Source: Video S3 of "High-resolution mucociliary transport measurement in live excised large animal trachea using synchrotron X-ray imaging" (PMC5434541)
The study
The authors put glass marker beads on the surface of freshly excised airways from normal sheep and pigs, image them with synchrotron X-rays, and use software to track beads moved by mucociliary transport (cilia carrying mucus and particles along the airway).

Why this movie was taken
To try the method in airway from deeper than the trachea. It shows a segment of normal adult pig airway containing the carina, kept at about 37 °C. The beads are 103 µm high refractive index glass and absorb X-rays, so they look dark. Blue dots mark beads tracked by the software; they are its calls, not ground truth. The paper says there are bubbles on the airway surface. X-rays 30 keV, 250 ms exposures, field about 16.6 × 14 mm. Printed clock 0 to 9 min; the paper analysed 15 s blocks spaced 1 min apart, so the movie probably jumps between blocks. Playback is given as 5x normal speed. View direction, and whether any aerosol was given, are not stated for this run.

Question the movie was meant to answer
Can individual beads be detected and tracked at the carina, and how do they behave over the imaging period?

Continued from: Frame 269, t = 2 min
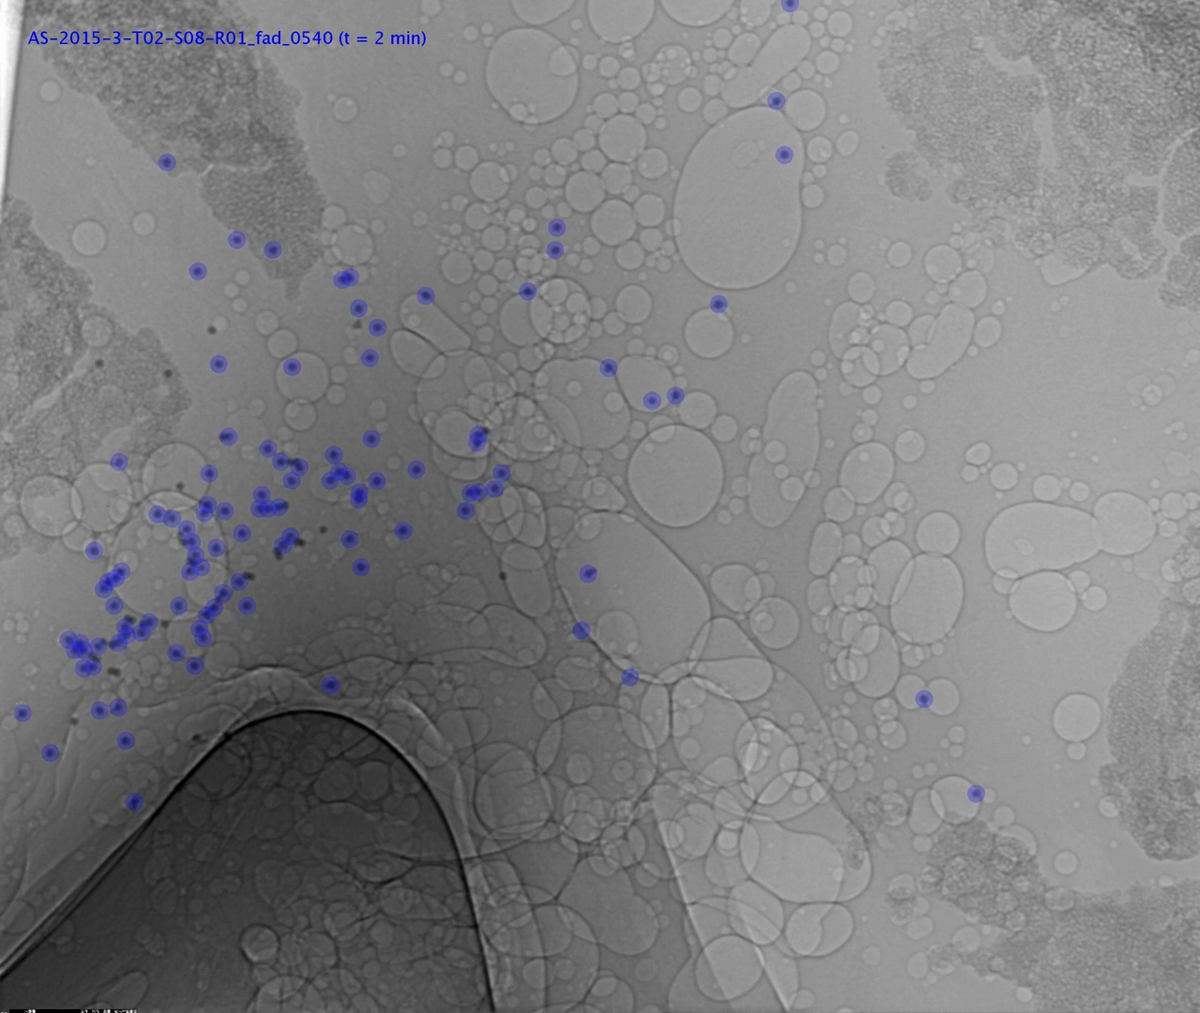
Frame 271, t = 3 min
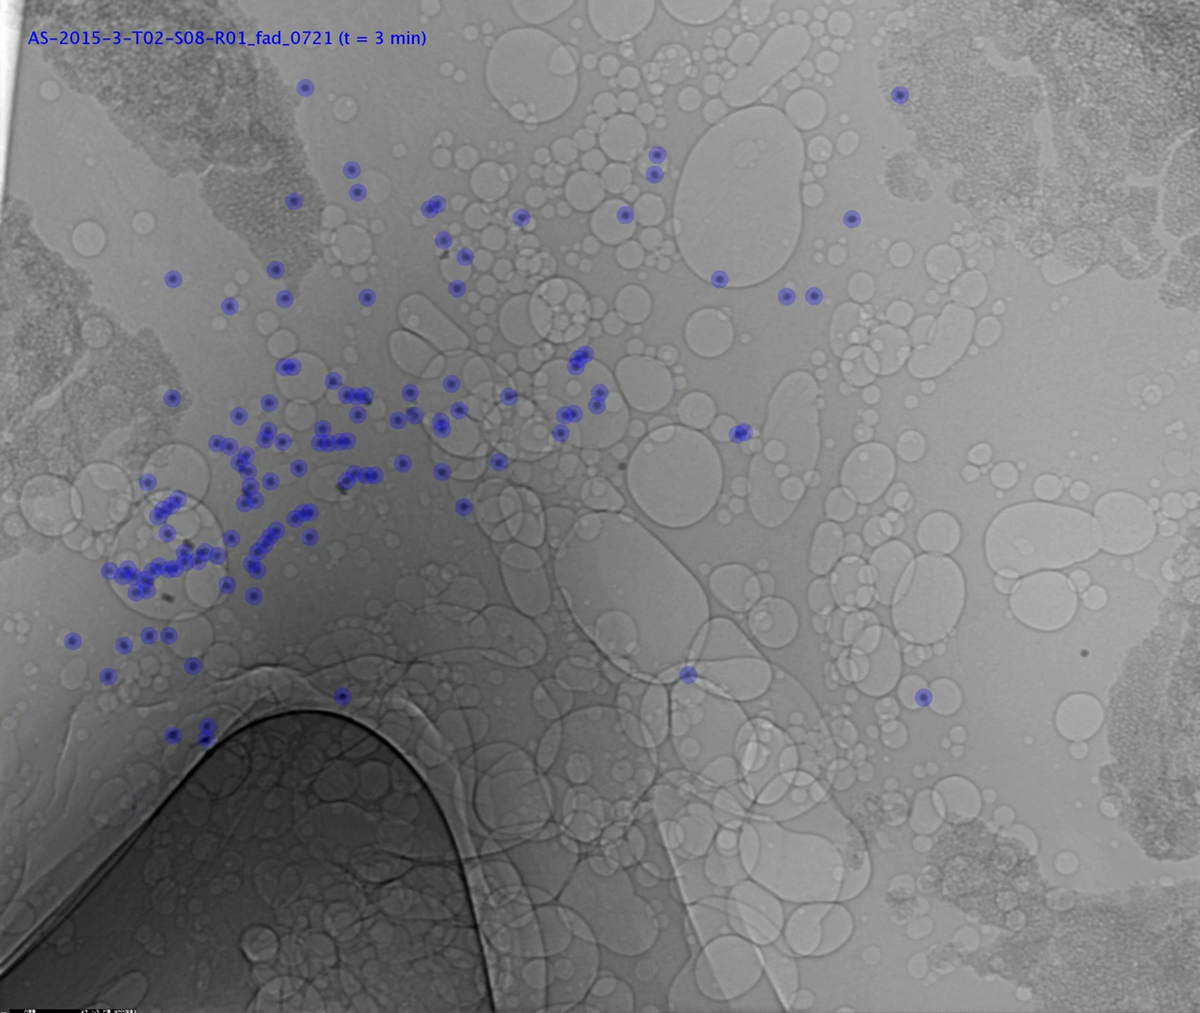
The mucociliary layer is clearing faster than before. Over the unseen 45 s or so, crowded-flank beads advanced about 1.2 to 1.4 mm (1.6 to 1.9 mm/min, against roughly 1 in the last gap), and many beyond the ridge about 1.6 to 1.8 mm (2.1 to 2.4 mm/min). Beads spread over several millimetres there share almost the same displacement and clumps keep their shape, which fits one cohesive mucus sheet. Warming, better-hydrated mucus or stronger ciliary beating could explain the gain, as could draining liquid.

Few beads now trail low on the flank, so upstream supply may be thinning. Farther along, several beads probably reached about 3 mm/min; the two fast leaders are gone, probably out of view. On the opposite side, an unmarked dark bead lies about where the climbing one should be, while its neighbour remains fixed.

The apex bead shifted about 0.2 mm off the main direction, so it is not fully anchored.

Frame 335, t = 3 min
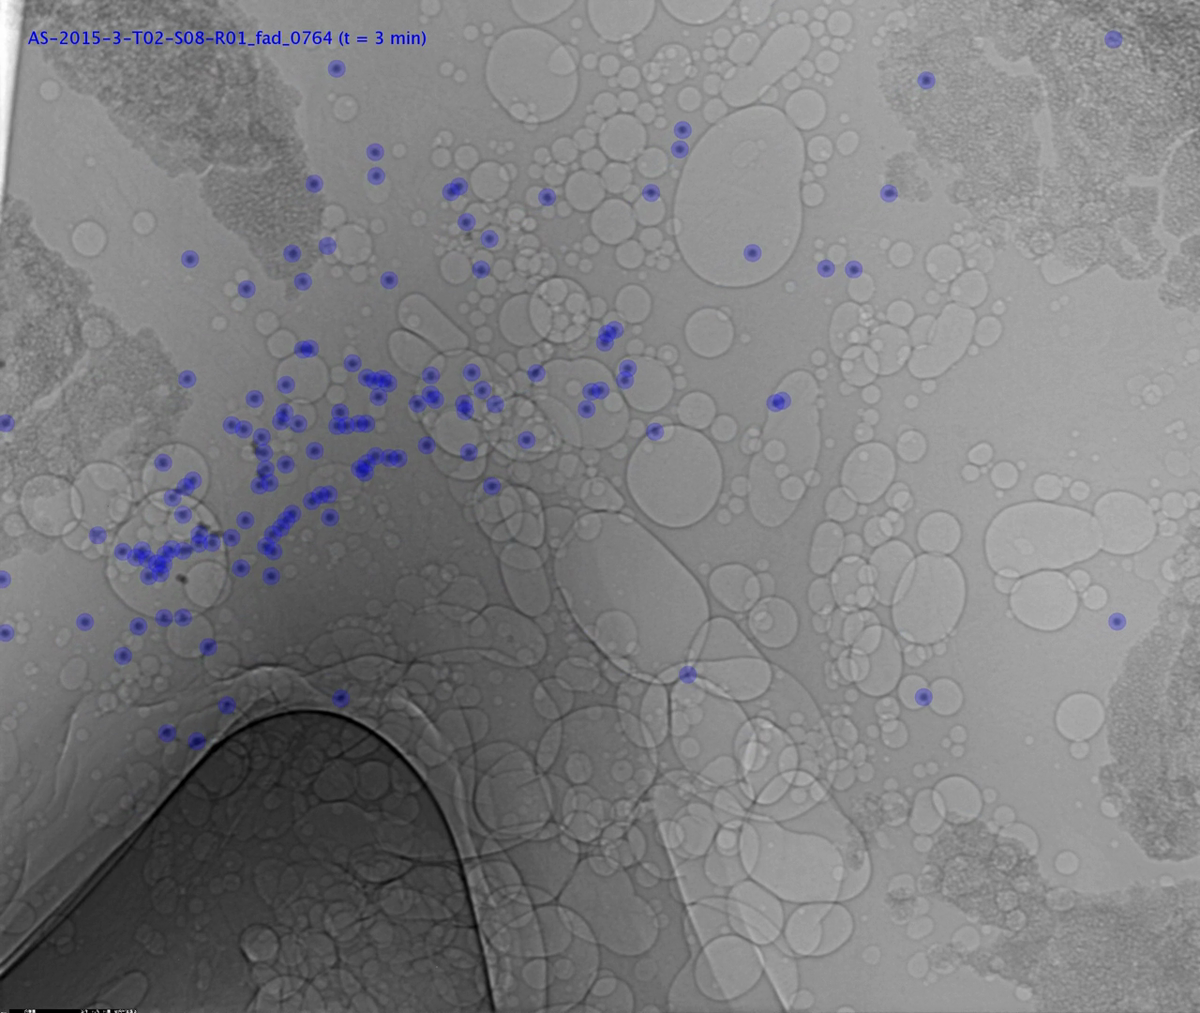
The mucociliary layer holds its faster pace through this roughly 11 s stretch, and motion is steady. Crowded-flank beads advance about 0.3 to 0.36 mm (1.7 to 2 mm/min). Beyond the ridge speeds mostly run from about 2 to 4 mm/min, rising along the path, although one of the farthest beads makes only 2.3. Clumps and pairs there stay intact, as in cohesive mucus.

At the ridge margin the stream splits: two touching beads separate, one climbing the flank about 0.4 mm while its partner and a neighbour creep backward about 0.1 mm. They may lie on opposing airway surfaces overlapped in projection, or in a local backflow or drainage. The apex bead barely moves.

New beads enter from the crowded side, so the earlier hint of thinning supply looks wrong. On the opposite side the unmarked bead is now marked and climbs at about 3.5 mm/min beside its fixed neighbour. A mark flickering beside a granular patch is probably false.

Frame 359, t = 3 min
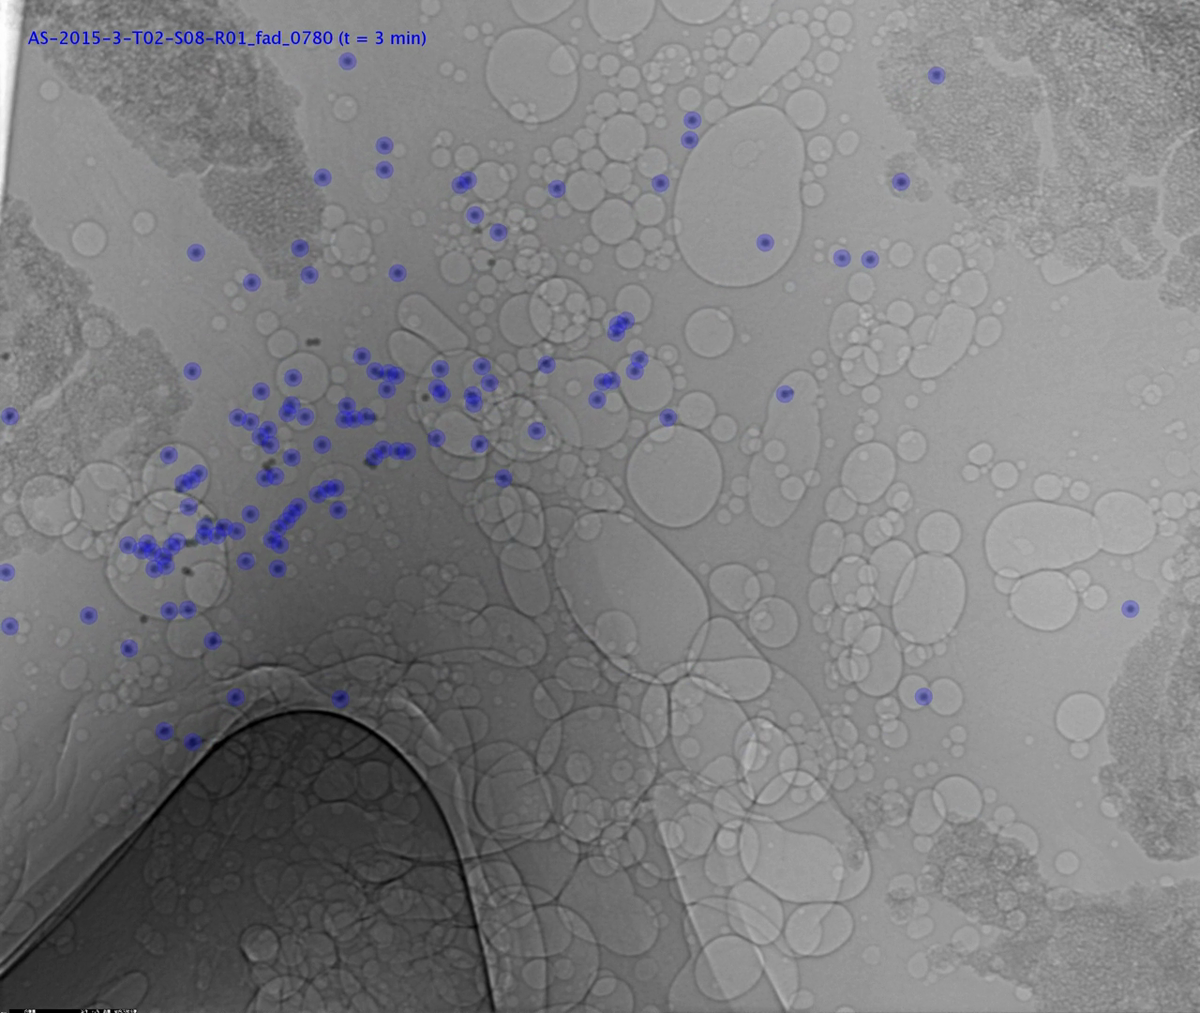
The mucociliary layer holds its faster pace through the last roughly 4 s of this block. Crowded-flank beads advance about 0.10 to 0.13 mm (1.5 to 2 mm/min) and those beyond the ridge mostly 0.15 to 0.28 mm (2.3 to 4.2 mm/min). Speed also seems to vary across the stream: past the ridge, beads nearer it run at about 3 to 4 mm/min, while several farther out make 2.3 to 2.8. Uneven ciliary drive or mucus thickness, or a channel of liquid, could explain this. Two neighbouring far beads advance equally, so the mucus between them is not visibly shearing.

At the ridge margin the split continues: one bead climbs about 0.16 mm while its former partner slips back about 0.06 mm, so opposing motion persists there. The apex bead stays put. On the opposite side, the climbing bead keeps nearly 4 mm/min beside its fixed neighbour.

Several marks drop out, but moving dark beads remain, so those were not cleared. Brief marks on bubble edges were probably false.

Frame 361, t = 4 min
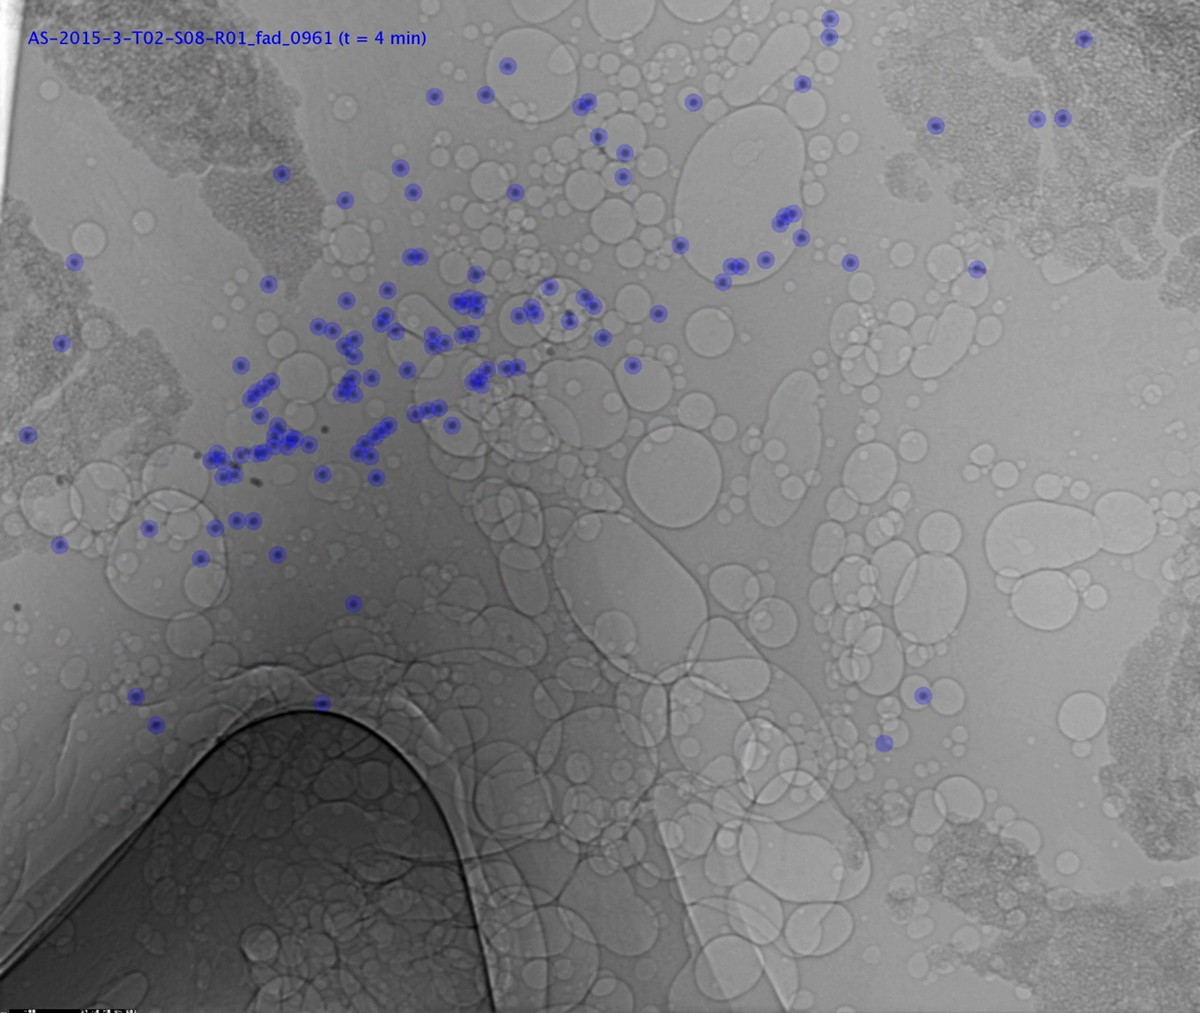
The mucociliary layer has sped up again, so transport at the carina is still strengthening rather than failing. Over the unseen 45 s or so, matched flank beads advance about 1.5 to 1.9 mm (2 to 2.5 mm/min, against 1.6 to 1.9 in the last gap). Beyond the ridge most cover 2 to 2.8 mm (2.6 to 3.7 mm/min), and several of the farthest probably reach 3.2 to 3.3 mm (over 4 mm/min). Faster beating or better-hydrated mucus could explain this, as could draining liquid.

Many clumps and pairs keep their shape, so the mucus remains locally cohesive while speed still rises along the path. Only a few beads appear to have entered from upstream, and the low flank is emptying.

At the ridge margin the two backward beads have continued about 0.6 mm, and the apex bead slipped about 0.3 mm toward the same side. That persistence supports a separate local flow or an opposing surface. The fixed bead opposite remains; a new mark near it lacks a clear bead.

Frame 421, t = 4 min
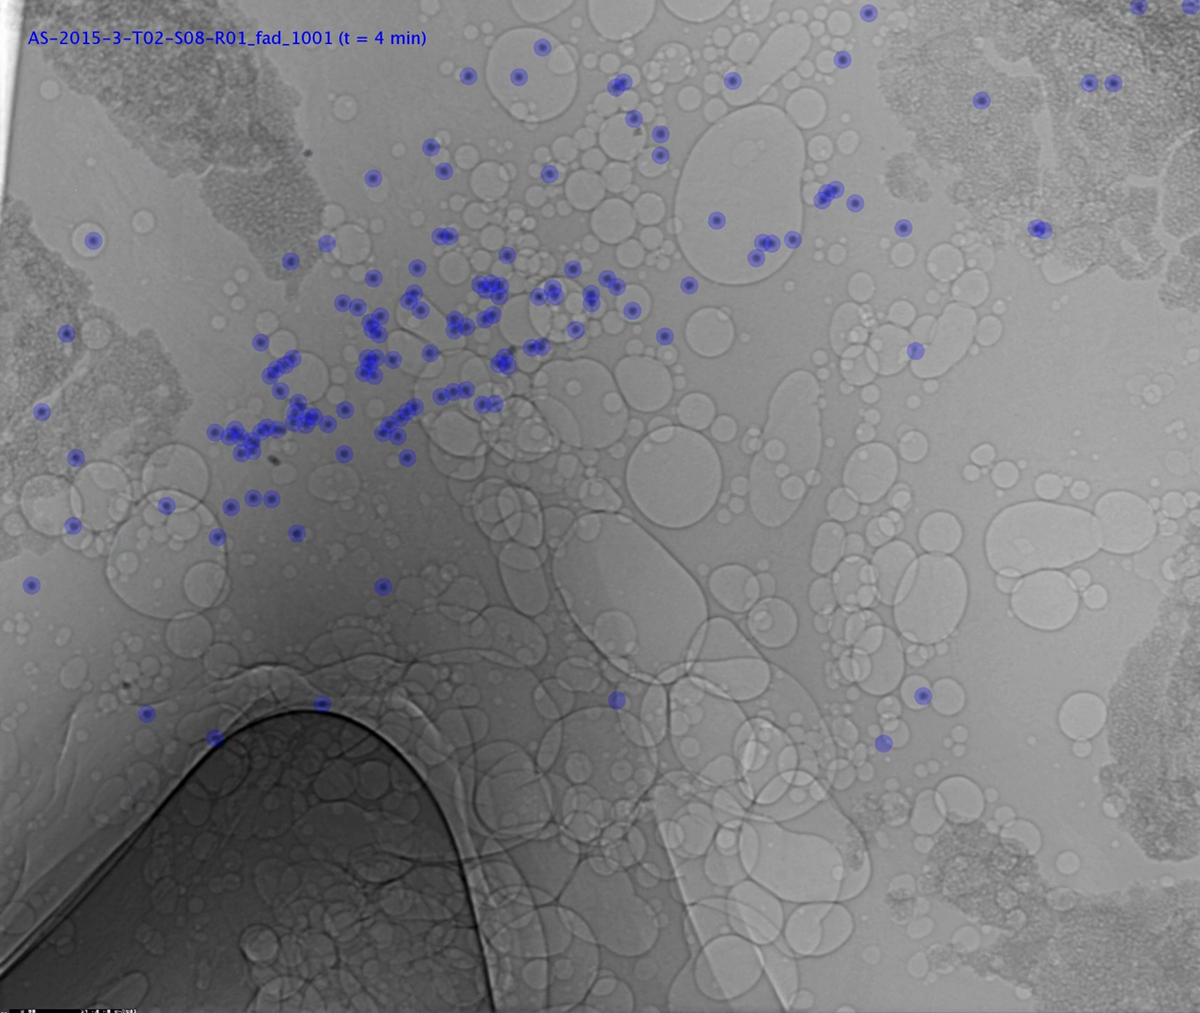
The mucociliary layer keeps its faster pace through this roughly 10 s, and speed is highest far along the path. Crowded-flank beads advance about 0.35 to 0.45 mm (2 to 2.7 mm/min), and those beyond the ridge mostly 0.4 to 0.65 mm (2.3 to 4 mm/min). The farthest make about 0.65 to 1 mm (4 to 6 mm/min). That approaches the earlier fast leaders, but in a different part of the airway: a bead now crossing where they sped up makes only about 3.8 mm/min. So no single place is always fast; drive, mucus thickness or a channel of liquid probably shifts over time. A close pair keeps its spacing, so the mucus stays locally cohesive while stretching over longer distances.

At the ridge margin the two diverging beads drift together about 0.2 mm, away from the main direction, so that separate motion persists; one loses its mark but remains visible. The apex bead and the fixed bead opposite stay put. A mark on the ridge edge sits over a small dark bead that barely moves, probably the third bead of that margin group, resting against the ridge where drive is weak. Few beads enter from upstream.

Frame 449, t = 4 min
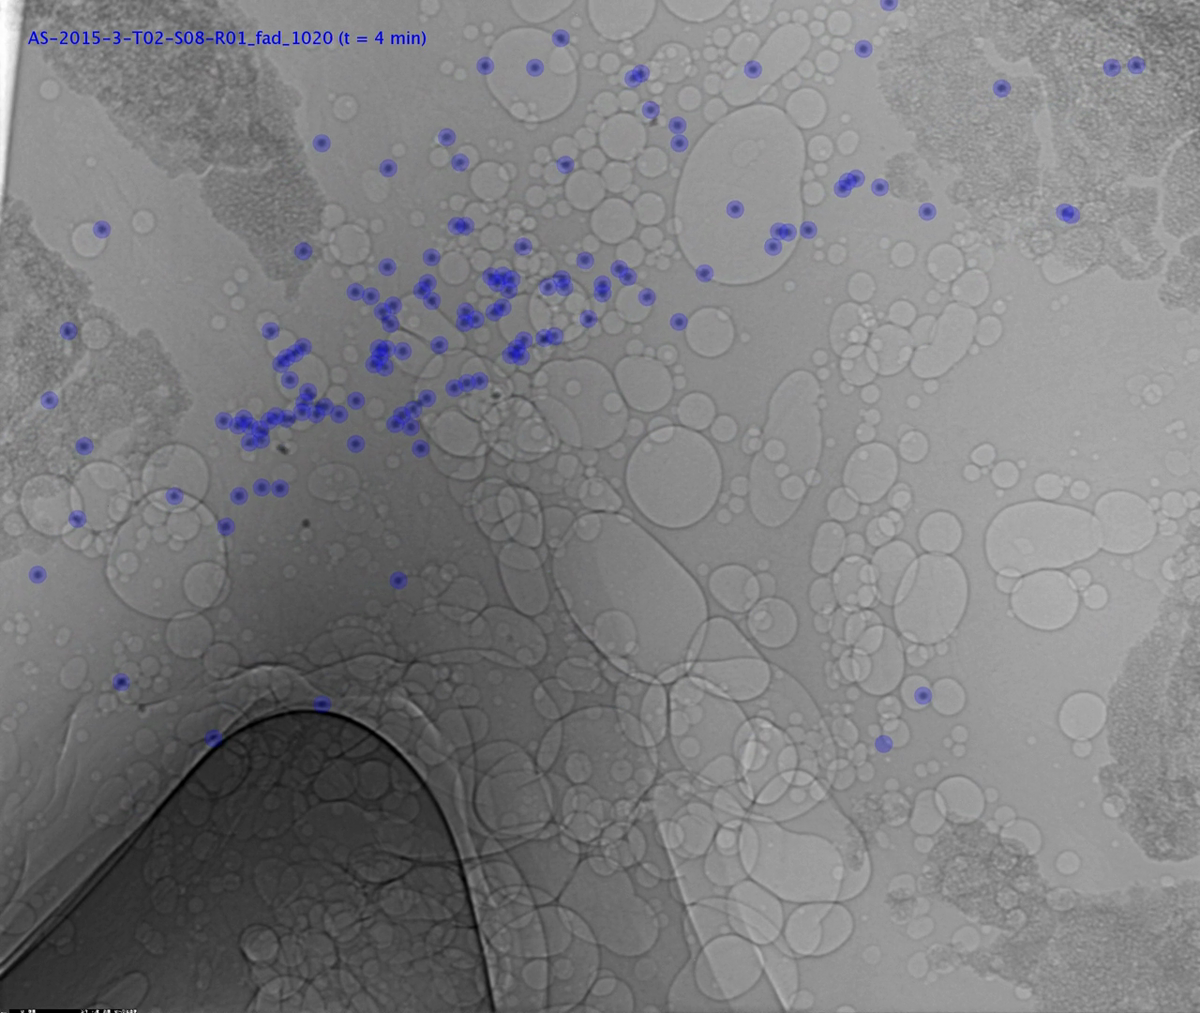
The mucociliary layer holds its faster pace through these last roughly 5 s of the block, with no sign of tiring. Crowded-flank beads advance about 0.17 to 0.21 mm (2 to 2.7 mm/min), those just beyond the ridge about 0.24 to 0.28 mm (3 to 3.6 mm/min), and the farthest 0.32 to 0.44 mm (4 to 5.5 mm/min). The far stream also shears sideways: beads on its ridge-facing side outrun those farther out. Stronger ciliary drive, thinner mucus or a channel of liquid could produce this. Close pairs keep their spacing, so the mucus still holds together locally.

One bead at the far edge of the flank creeps only about 0.06 mm while neighbours cover 0.2 mm, suggesting patchy anchoring or weak drive. At the ridge margin, the two stray beads continue about 0.1 mm away from the main direction. The apex bead and the fixed bead opposite stay put.

Two beads leave the field, but several that merely lose marks remain visible and moving. No new beads clearly arrive from upstream.

